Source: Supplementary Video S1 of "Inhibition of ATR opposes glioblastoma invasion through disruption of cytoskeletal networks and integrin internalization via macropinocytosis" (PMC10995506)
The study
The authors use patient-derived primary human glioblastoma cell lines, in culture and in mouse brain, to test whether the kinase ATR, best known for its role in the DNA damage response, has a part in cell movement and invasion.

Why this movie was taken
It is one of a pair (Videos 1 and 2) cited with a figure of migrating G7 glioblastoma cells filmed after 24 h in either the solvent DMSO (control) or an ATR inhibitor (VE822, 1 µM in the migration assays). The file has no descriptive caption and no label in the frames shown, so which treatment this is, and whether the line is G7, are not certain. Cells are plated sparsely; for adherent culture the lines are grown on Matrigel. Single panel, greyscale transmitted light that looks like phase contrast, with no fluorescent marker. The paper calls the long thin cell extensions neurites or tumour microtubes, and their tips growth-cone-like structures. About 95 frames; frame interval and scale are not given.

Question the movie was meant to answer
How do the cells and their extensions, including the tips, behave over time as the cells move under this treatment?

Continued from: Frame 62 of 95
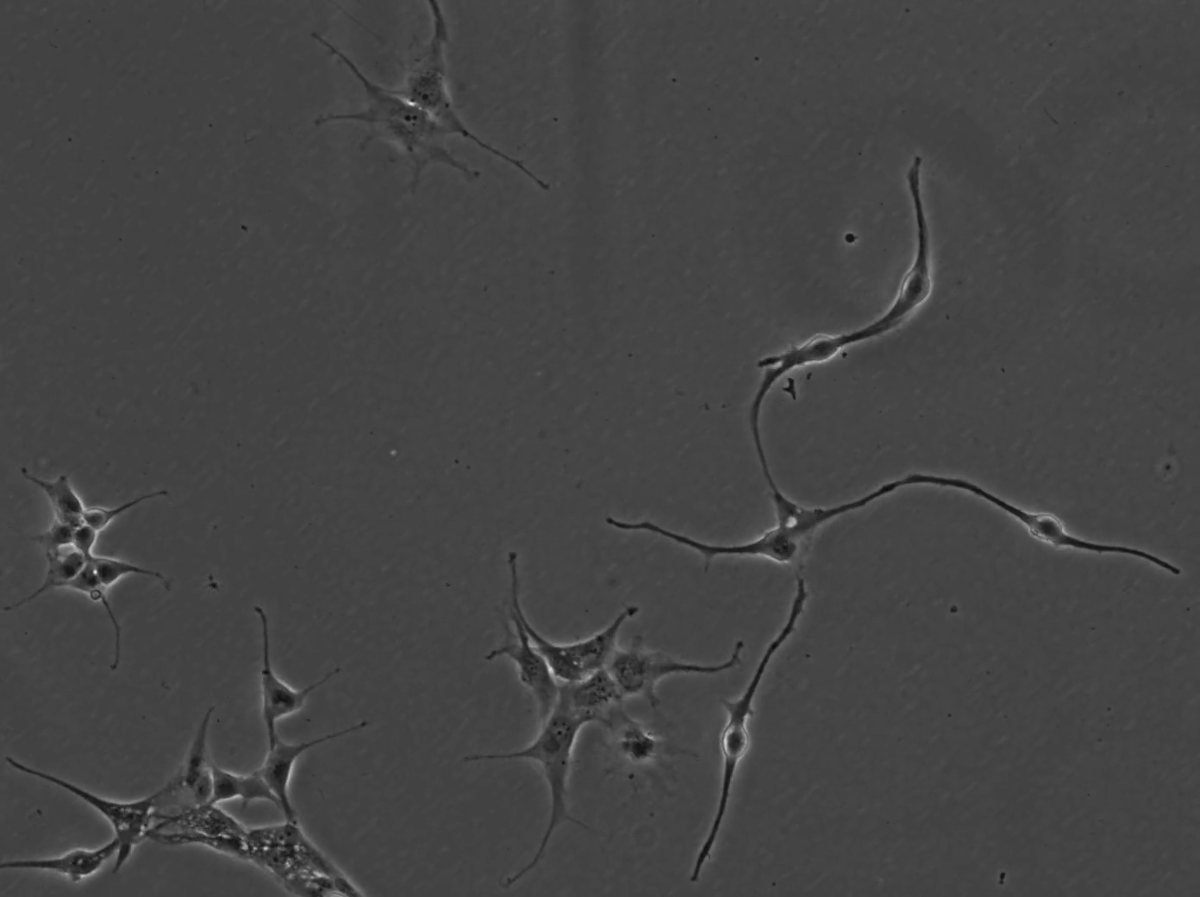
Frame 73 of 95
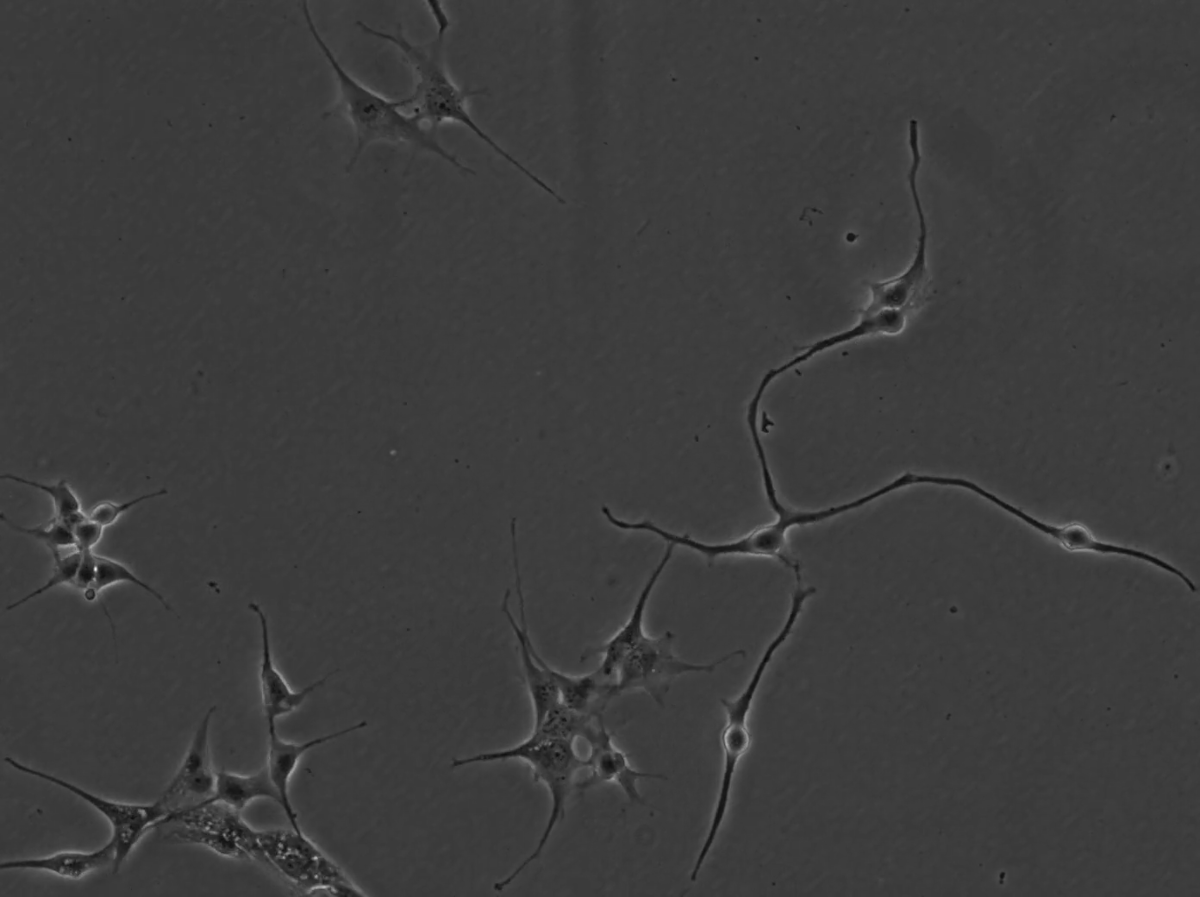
The solitary cell is losing its clean forward travel as the inner daughter catches up along its process. Its body advances until about frame 67, then slips back while its free tip keeps creeping outward; by frame 73 the bodies abut and its margin spreads raggedly. Its rear process withdraws along the inner daughter, which keeps a long thread anchored near the zone it left. Body position and tip advance are probably governed by separate traction and adhesion sites.

In the central group, the compact dark core respreads, with short processes from about frame 68, so my degeneration reading now looks unlikely and it is probably a living, rounded cell recovering adhesion. A groupmate's process thins, lengthens and by frame 73 reaches the extension of the lower cell's sister, though touching alone is visible. That sister's body closes the bright gap beside the thread and puts out a fine process that meets the lower cell's rear tip by about frame 70. The lower cell's body stays put.

The outer daughter's body follows its tip, then slows after about frame 68 as its tip nears the edge of the field; its rear tether persists. In the upper pair, short processes are lost as a gap opens and both cells elongate.

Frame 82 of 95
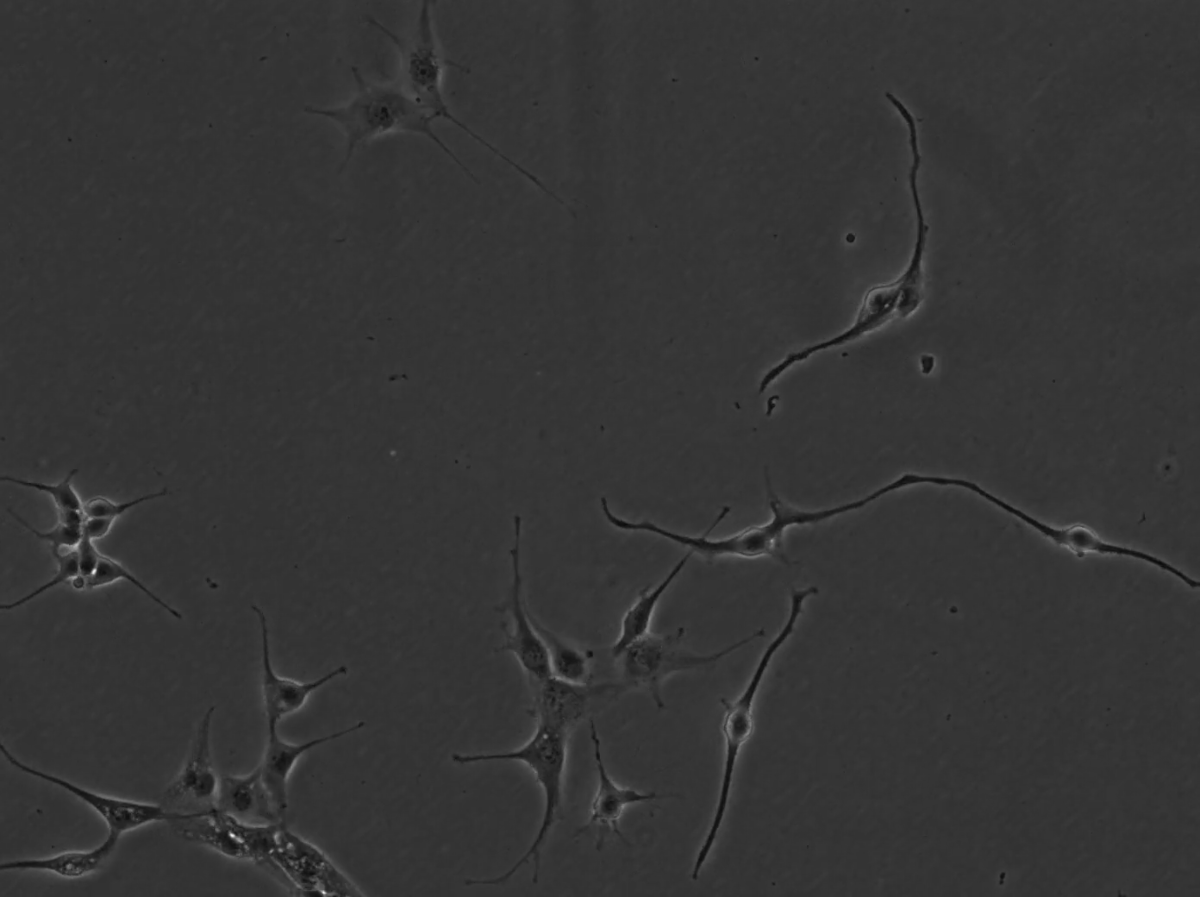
The inner daughter finally releases its rear. The thick end of its trailing thread draws back from frame 75–76, a fine strand still holds at 77 and has parted by 78; the freed end then shortens more slowly, leaving a stub on the lower cell's sister. Retraction began before the last attachment failed, so contraction was probably working against a surviving adhesion. The inner daughter's body now overlaps the solitary cell's, and the free tip advances, so the track has become a shared front, though whose tip it is can no longer be told.

The central group is loosening. The respread dark-core cell opens a gap by frame 75, keeps one thin tether and stands apart by 82 with radiating processes, confirming that it is alive and adherent. One of the strands between the group's halves lets go by 78, though a thin sheet still joins them. The long upper process thickens as cytoplasm fills it. A groupmate's process crosses the extension of the lower cell's sister and continues outward, so that contact did not stop growth.

The sister loses its fine process to the lower cell by about frame 75. In the upper pair, one cell abruptly withdraws its long process around frames 77–79, then puts out shorter ones.

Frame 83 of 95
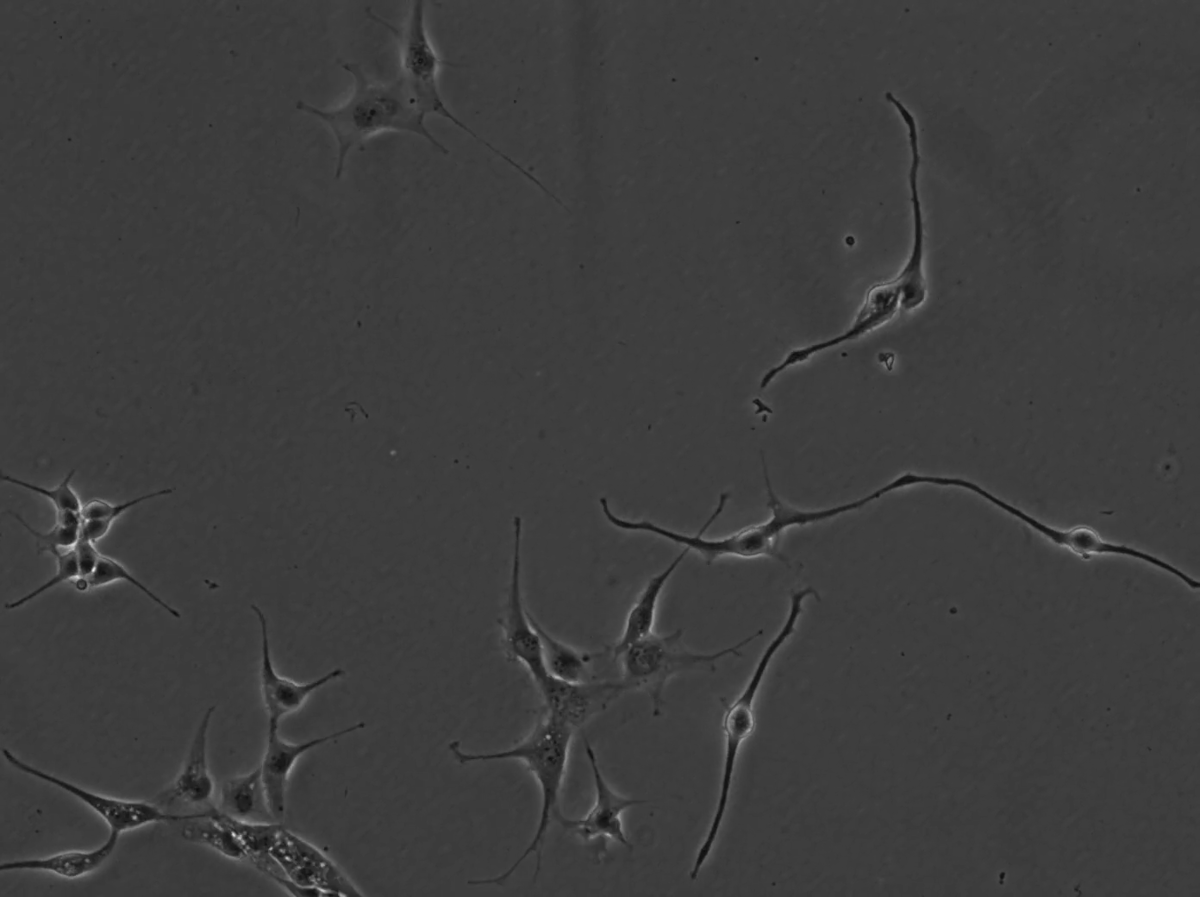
The cells keep net shape while exchanging individual processes, and the clearest change is in the detached dark-core cell, which is reassigning its adhesions. Its beaded upper process shortens and becomes a smoother taper, its outward process also draws back, and a short new one appears on the side facing the central group's long lower process. Probably adhesions fail locally on two arms while actin assembly starts on a third; whether the new tip touches its neighbour is unclear.

The lower cell's sister lengthens a fine process from a widening base, at the stub left by the inner daughter's released thread and along the thread's old line, so a vacated path may again be guiding a tip. The process crossing this cell advances slightly again, with its body following. The flat groupmate narrows its outward sheet into a thin process with side spikes, its tip fixed, suggesting that the margin draws in between persistent adhesions.

In the upper pair, one process shortens while another on the same cell lengthens. The two abutting track cells show a clearer boundary, consistent with contact rather than merging.

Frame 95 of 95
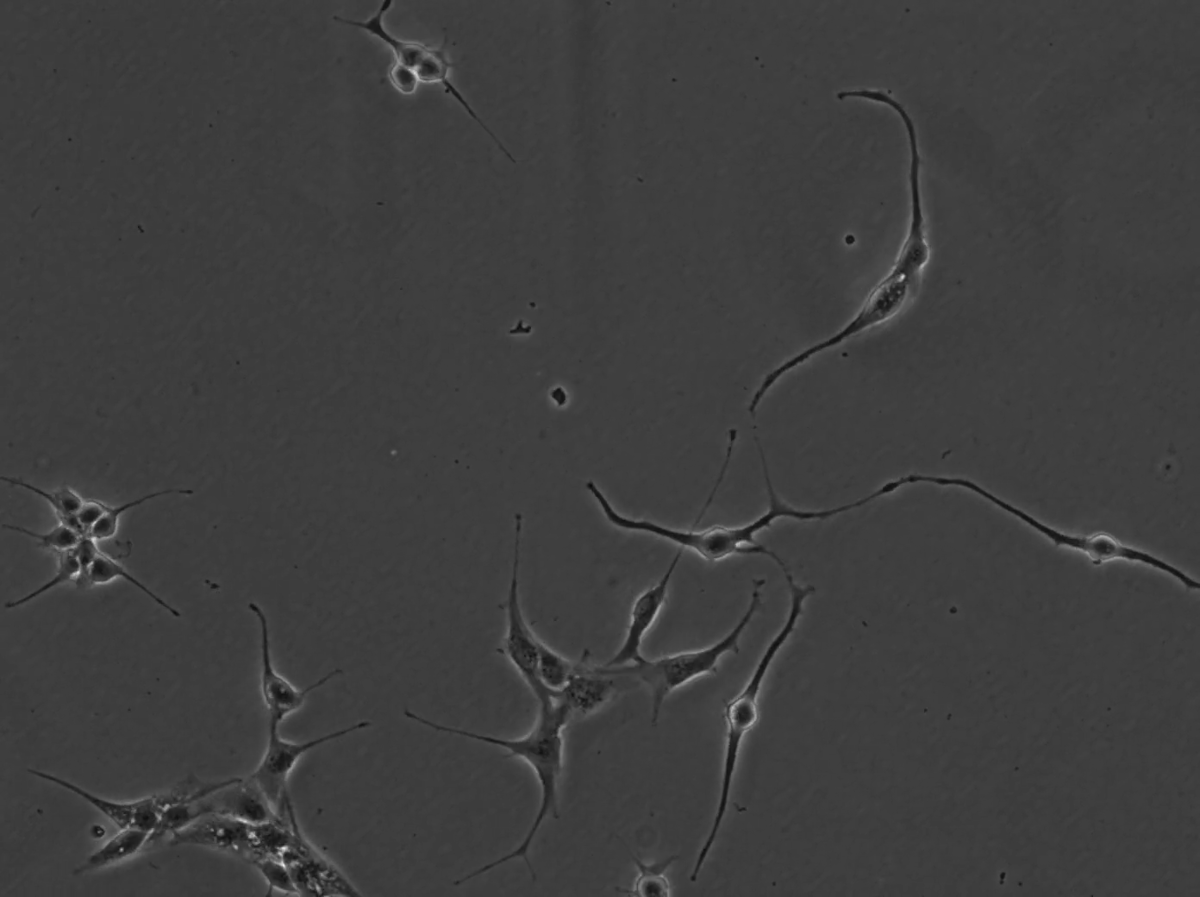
Division and migration continue side by side to the end. The flat cell of the upper pair stays spread to frame 89, rounds at 90, is a bright sphere beside its partner by 91, and by 95 is replaced by two rounded bodies, so it has divided. No other division is evident in this stretch.

The dark-core cell loses its upper process and travels well away from the central group, passing the lower cell's leading tip and reaching the edge of the field, compact with short processes: recovered adhesion supports real movement. The rest of the group stays joined by a thin bridge.

The lower cell's sister sends a curved process to the lower cell's rear tip by about frame 91, remaking a contact the two had lost. Its link to the outer daughter thins locally, perhaps under tension. The process crossing it advances behind a knobbed tip while its shaft thins, and its body barely gains ground. The flat groupmate rebuilds its narrowed sheet into a stout process, so drawing in the margin did not lead to loss of that arm.

The track pair lengthens at both ends as its bodies align. Tip growth, retraction and division all operate here, but the movie alone does not identify its treatment.

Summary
These glioblastoma cells move by coordinating partly independent parts. Tips probe and anchor, bodies slide along anchored extensions, and rear adhesions let go late, probably under actomyosin tension.

Mitosis interrupts this cycle. A cell withdraws its extensions, rounds up for a few frames, divides and rebuilds processes. Divisions cluster early: of about eleven cells outside the large left cluster, eight divide by frame 34. All four of the left group split (6, 9, 24–25, 28), as do the linked pair (13, 25) and the central pair (22–23, 34). The next evident division is in the upper pair at 95.

The daughters born at 25 left in different directions. The outer one travelled outward, slowing after about 68, with a persistent tether. The inner one slid into a long process that met the solitary cell's extension at 36, rounded the bend by 57, released its rear thread at 77–78 and then shared that cell's track. The lower cell moved away from its own sister until about 64, then slid partly back. The solitary cell reversed polarity around frame 11, then alternated between travel and two-ended extension.

One central cell left its group after about 75; the rest stayed joined by a thin bridge. The large left cluster stayed mostly in place.

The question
The movie answers partly. Under this unidentified treatment, cells keep polarising, extending, retracting and migrating. Long extensions can persist (38–95), yet individual ones collapse within one to a few frames (6–8, 38–39, 77–79). Most tips are tapered or slightly swollen and creep forward, rarely widening into fans or ragged sheets. Tip and body often move separately: the lower cell's leading tip advanced while its body waited (48–54), then the body caught up (54–64). Rear release is stepwise: one of its trailing branches collapsed at 36–38 while the other held.

The companion Video 2, also unlabelled, shows long extensions and contacts too, but there a chain of cells withdraws its extensions and draws together around frames 57–64. One field each, without treatment labels, scale or timing, cannot show whether ATR activity alters any of this. Actin, adhesions and membrane traffic are also unlabelled.

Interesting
1. Daughters rebuilt their mother's shape. At frame 26 two tips of the first division's daughters lay almost exactly on hers from frame 1, and other processes grew along the partner's vacated arms. Respreading along retraction fibres is known in other cells (PMC7614879); storing a migration path this way is a guess. Label membrane and integrin, cut the fibres by laser before respreading, and compare regrowth directions with chance.

2. Eight divisions by frame 34 and only one evident later is uneven. Groups may be clones of similar age, plating may have partly synchronised them, or it may be chance. ATR inhibition can force early mitotic entry in some cancer cells (PMC6822251), but nothing here shows that. A cell-cycle reporter and many fields per treatment would test it.

3. A central cell became bright-rimmed around a dark core at 44, collapsed near 57 without visible division, respread by 73 and migrated away by 95. This could be failed mitosis, escape from beneath or within another cell, or temporary loss of adhesion. Recovery is well supported; the cause is not. Film histone and membrane reporters, then measure DNA content.

4. A cell followed a neighbour's process without obvious repulsion (36–82). Tumour cells might guide one another along extensions, though both could be following the same matrix track. Contact guidance is moderately likely. Differently labelled cells on uniform matrix, with cadherin blockade or process ablation, would test it.

